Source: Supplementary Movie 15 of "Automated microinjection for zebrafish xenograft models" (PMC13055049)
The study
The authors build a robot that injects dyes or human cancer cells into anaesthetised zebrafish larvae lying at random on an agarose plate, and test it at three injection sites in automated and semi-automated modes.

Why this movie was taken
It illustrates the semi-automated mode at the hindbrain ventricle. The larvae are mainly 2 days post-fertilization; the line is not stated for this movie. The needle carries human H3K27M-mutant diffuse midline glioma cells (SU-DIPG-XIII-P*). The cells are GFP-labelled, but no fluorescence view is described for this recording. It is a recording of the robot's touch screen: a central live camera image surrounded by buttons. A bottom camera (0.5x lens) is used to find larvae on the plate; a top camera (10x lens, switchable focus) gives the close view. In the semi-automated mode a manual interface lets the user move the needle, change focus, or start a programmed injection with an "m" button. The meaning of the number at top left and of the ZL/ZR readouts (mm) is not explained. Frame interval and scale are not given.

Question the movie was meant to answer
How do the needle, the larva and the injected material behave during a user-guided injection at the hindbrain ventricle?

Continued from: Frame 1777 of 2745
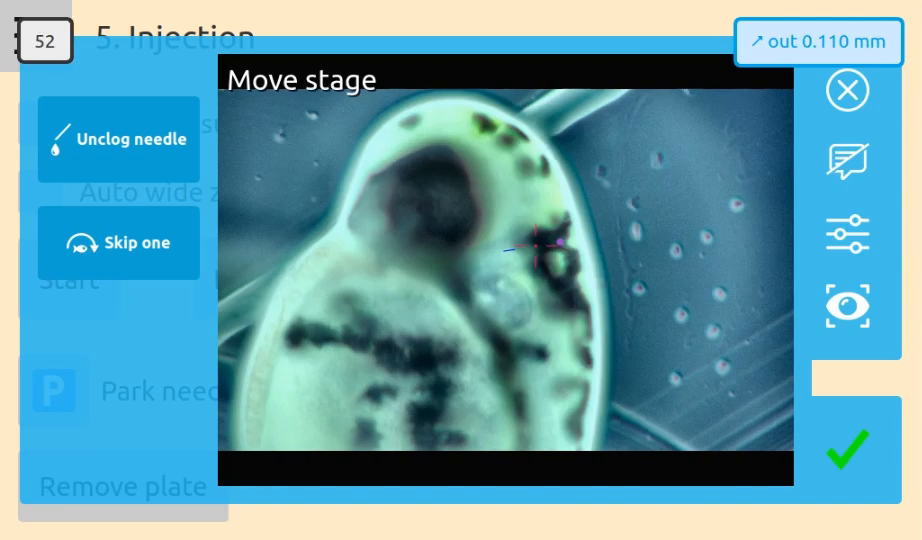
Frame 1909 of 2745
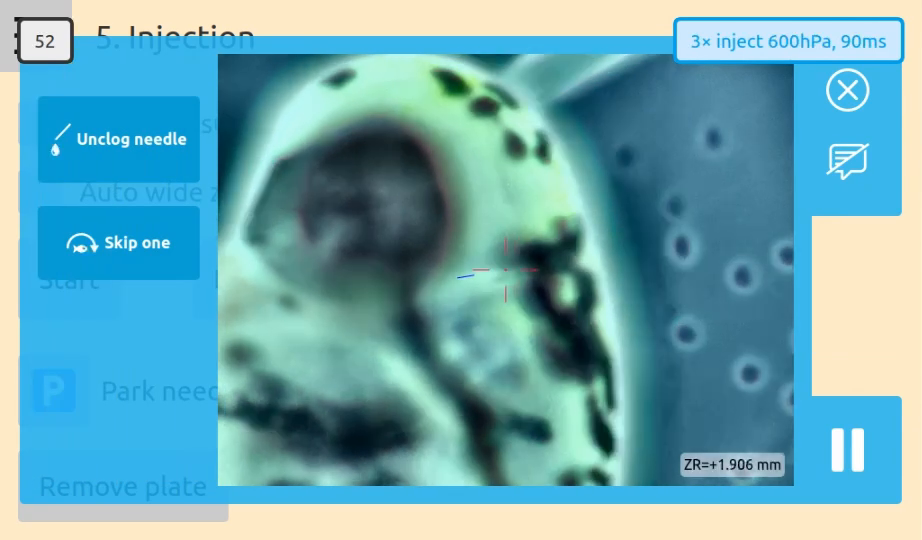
The second larva has probably been given glioma suspension at its hindbrain roof, but the only material seen is outside the head. The robot logs two 600 hPa, 90 ms pulses and a pause for inspection; the user then opens the manual controls and a third is logged, presumably because the first dose looked too small or uncertain.

During the first pulse, small round, ringed bodies appear along the dorsal head margin, which was smooth just before. They drift along it through the second pulse, then slow to rest during the pause; the third pulse brings no obvious further wave. Their timing, shape and drift fit glioma cells or droplets escaping into the liquid film, perhaps back along the puncture track, better than resting debris; without fluorescence their identity is unproven.

Inside the head, the tissue between eye and dorsal melanophores stays smooth throughout, unlike the first larva, where it filled with rounded bodies. A deeper focal plane or overlying pigment could hide cells, but this dose may largely have missed. The eye, ear and dorsal melanophores keep their arrangement, with no twitch or ventricular bulge. The final softening and slight sideways shift of the head fit refocusing or the start of needle retraction better than active movement.

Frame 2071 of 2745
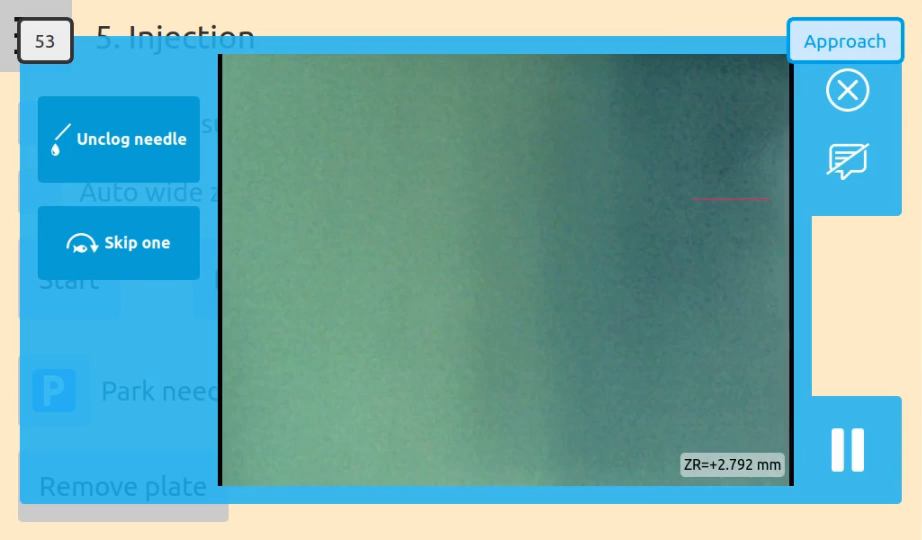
The second larva's injection ends as the needle withdraws and the head drops out of focus; the robot then prepares another host, and no glioma cells are visibly delivered in this interval. The withdrawn needle carries a rounded cap, probably fluid held at the glass by surface tension, and dark patches remain inside. A similar cap was there before the first injection, so it need not be newly expelled suspension. The patches keep their order and only soften with focus, so packed cells may remain, but flow or a clog cannot be judged. The count rises from 52 to 53 as this cycle ends, probably logging a treated larva rather than a confirmed graft.

The next larva, probably a third host, lies on its side with an intact round yolk and scattered melanophores. It shows no twitch across the wide views, consistent with anaesthesia, though its heartbeat cannot be judged. Its hindbrain should lie dorsal to the ear, but no ventricle is resolved. During "Approach" the close view is fully defocused, so neither contact nor tissue response can be assessed.

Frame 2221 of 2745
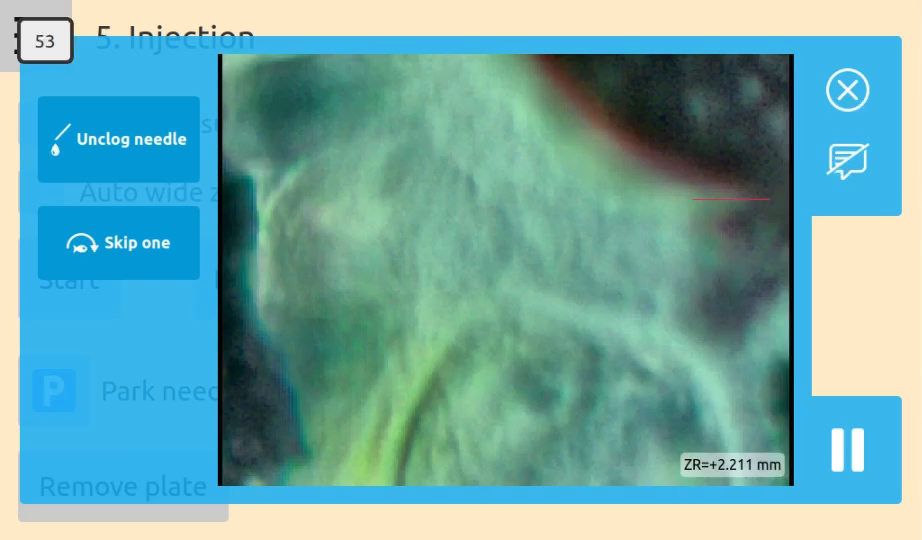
The next larva, probably the third host, is being located in depth, and its graft has not visibly begun. As ZR falls from +2.792 to about +2.21 mm, its head emerges from blur. The large smooth dark curve is probably the pigmented eye, and the thin-walled compartment with internal folds beside it is probably the otic vesicle, where semicircular-canal tissue grows inward. The ragged dark patch between them fits melanophores. The hindbrain should lie close to the ear, though no ventricle is outlined.

Fine mottling between eye and ear, probably surface epithelium, sharpens first; it then softens with the ear folds and pigment while the head margin away from the pigment becomes crisp. This order fits focus passing from near skin to the deeper outline of a rounded head. ZR barely changes in that last step, so it may not capture all the refocusing.

Eye, ear and pigment keep their arrangement, without a clear twitch or dent, and no needle or released glioma cells can be recognised.

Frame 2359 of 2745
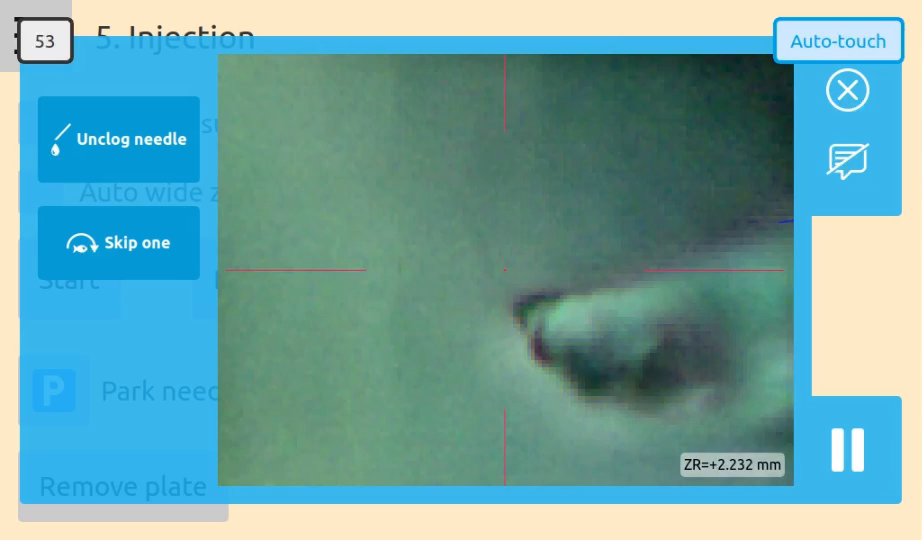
The third host is mapped and the needle approach has begun, but contact with its head is not yet visible. The larva lies on its side, with its pigmented eye, its otic vesicle holding two otoliths, and its yolk now resolved together, which confirms the eye and ear readings from the blurred close view. The cross lies between eye and ear, so the hindbrain, dorsal to the ear on the side away from the yolk, probably still has to be brought under the needle. That region is dark, probably because the curved head and liquid film bend light away, and no ventricle is outlined.

Eye, otoliths and yolk keep their positions as illumination changes, with no twitch, consistent with continued anaesthesia.

The needle then appears in focus away from the larva, without an obvious rounded cap. The tip also looked bare in this kind of view before the two earlier injections, so this need not mean that fluid has been lost. During "Auto-touch", dark patches remain inside the blurred tip, perhaps packed glioma cells; none is seen leaving.

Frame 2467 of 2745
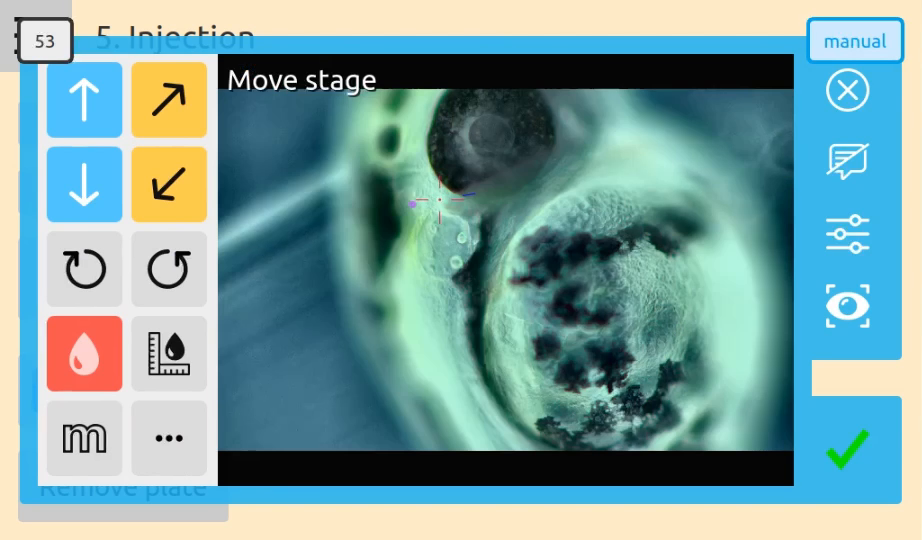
The needle has probably come down to the skin, or the liquid film over it, at the side of the third larva's head, without visibly piercing it. ZR falls steadily from +2.232 to +2.082 mm while the tip holds its place, and the pigmented eye margin sharpens beside it, mostly in the last steps, as in the earlier approaches. The pattern inside the glass shifts gradually during the descent, so changing light from the eye and head behind it explains this better than glioma cells flowing. That also weakens the wetting explanation I offered for the second larva.

As control passes to the user, the eye and lens are round, the ear holds both otoliths, and the yolk is smooth-contoured beneath branched melanophores. The skin shows no crease, dent or twitch, so any contact is light. The cross still lies between eye and ear, so the hindbrain probably still has to be brought under the needle, as "Move stage" suggests.

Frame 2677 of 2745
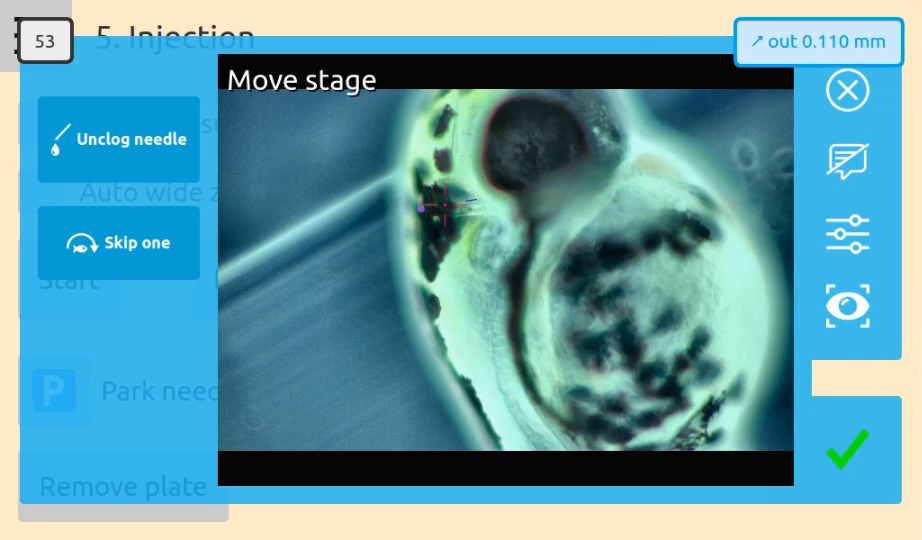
The needle has probably pressed into the side of the third larva's head and been guided into its hindbrain roof, although the puncture itself is not seen. As the program reports 0.105 mm down, the otoliths fade and the ear's outline softens, which deeper focus alone could produce. With the inward steps ("up to edge" 0.060 mm), the cross reaches the dorsal melanophores; larva and agarose marks shift largely together, so this is mostly plate movement.

Fine streaks and a dark wedge then run from the target toward the ear, whose outline looks wrinkled. They recur at the same stage as in the earlier larvae, which favours skin buckled around the needle, or the shaft itself, over fixed anatomy. Here they remain after the 0.110 mm "out" step, so partial withdrawal has not visibly relaxed the tissue.

The melanophores and yolk stay intact, with no active twitch. The ventricle is not outlined, and no pulse or glioma cell release is visible yet.

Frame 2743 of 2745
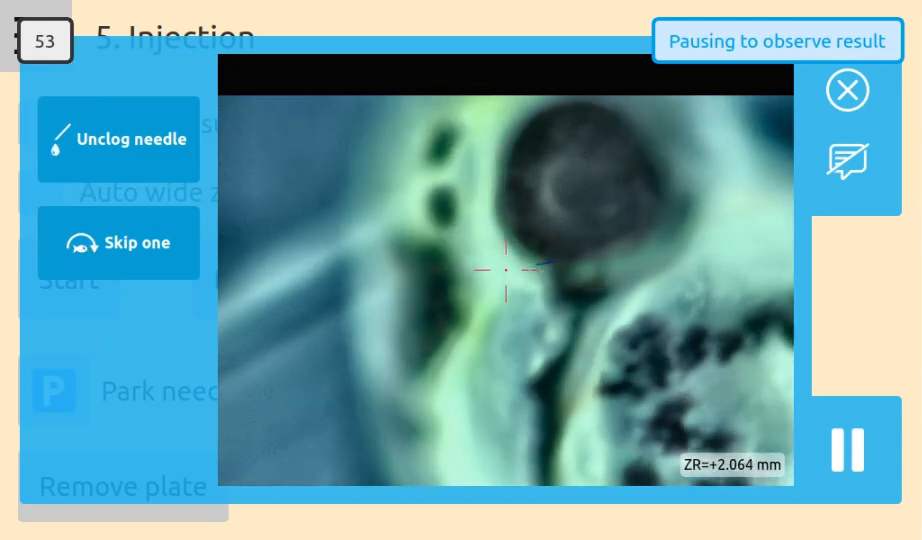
The glioma suspension has probably been delivered at the third larva's hindbrain roof, and part of it can now be seen. The robot logs two 600 hPa, 90 ms pulses, then pauses for inspection. Small dark specks already lie in the strip between the eye and the dorsal melanophores, ahead of the target, when the first pulse is shown. After a brief refocus, more and larger rounded bodies fill this strip and others gather beside the target and along the edge of the pigment near the ear; they shift a little, then settle and persist. This resembles the bodies that filled the first larva's head, so they are probably glioma cells. They could lie in the connected ventricles, under the skin or in the film over it; depth is not resolved. The user opens the manual controls, yet no further pulse is logged, unlike the second larva.

The eye, ear and dorsal melanophores hold their arrangement, with no twitch or ventricular bulge. The streaks between target and ear stay through the pulses.

As ZR then rises from +1.859 to +2.064 mm, probably with needle withdrawal, the lens and yolk melanophores sharpen and the streaks and bodies disappear from focus. Head landmarks shift together slightly toward the dorsal side, so elastic release, refocusing and plate movement cannot be separated. The eye and visible yolk look intact, with no yolk leak or collapse. Retention in the ventricle and graft survival would need fluorescence and later imaging.

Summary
Anaesthetised zebrafish larvae, immobile on agarose under thin liquid films, serve as hosts for human glioma cells. Each lies on its side, so the needle is guided through the side or dorsal margin of the head toward the hindbrain ventricle, beside the ear. Frame interval is unknown, so times are frame numbers.

Three larvae were treated. For each, focus descended through eye, ear and pigment (about 199-511, 1111-1489, 2071-2359), and the needle came down to or near the skin (by 661, 1573, 2467). A programmed downward step and inward plate movements followed (661-853, 1573-1777, 2467-2677), with probable skin buckling near the ear, clearest in the second larva. After a 0.110 mm backward step, pulses of 600 hPa and 90 ms were logged: two, three and two (by 1021, 1909, 2743).

With the pulses, rounded bodies, probably glioma cells, appeared within the outline of the first and third heads (from 871 and 2686), but only along the outer margin of the second (from about 1806). Eye, ear and yolk kept their form through the pulses, without a visible twitch, bulge or yolk leak.

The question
The movie answers this partly. The needle descends toward the side of the head, is brought to the dorsal melanophores over the hindbrain, steps back before the pulses and withdraws (661-1021, 1573-1936, 2467-2743). The larvae stay passive; head tissue probably yields locally, but much of the apparent shrinking of the head in the downward step is a magnification change of about 13-15% that also affects the yolk. Puncture is never seen directly.

The injected material is seen as separate rounded bodies. In the first larva they spread forward from the target between eye and dorsal pigment within at most five frames, and some later lie outside the dorsal margin. In the third the pattern is similar. In the second none is seen inside. The ventricle is never outlined and depth is not resolved, so the bodies could lie in the ventricles, under the skin or in the surface film. Retention and survival remain unknown. The rounded cap at the needle tip was present before the first injection and says little about delivery.

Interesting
1. Streaks along the needle's axis appear between eye and ear in all three larvae with the inward steps (776, 1696, 2586). In the first and third they last through the pulses; in the second they are lost with a focus change before the backward step. Skin probably folds around the needle and could strain the ear. Confidence is moderate for tissue deformation, low for ear strain. Side-view imaging with membrane-labelled skin, then later otolith and balance checks, would test this.

2. The same pulse setting gave different outcomes. The first and third heads filled with rounded bodies, while round bodies drifted along the outside of the second and its interior stayed smooth, even after a third pulse. The second needle position may have missed the cavity or the suspension flowed back along the puncture track; cells hidden by focus are an alternative. Confidence is high that material appears with the pulses, moderate that it is cells, low for the compartment. GFP imaging during the pulses, with cell counts inside and outside the head, would distinguish these.

3. No larva visibly twitches or swells during the pulses, even when material clearly leaves the needle in the first. A clog therefore cannot explain the stillness there; anaesthesia probably blocks escape responses, and the connected ventricles may absorb the volume or let it leak out. Confidence is high for the lack of visible movement, low for its cause. Tracer dye, lighter anaesthesia and heartbeat recording would help.

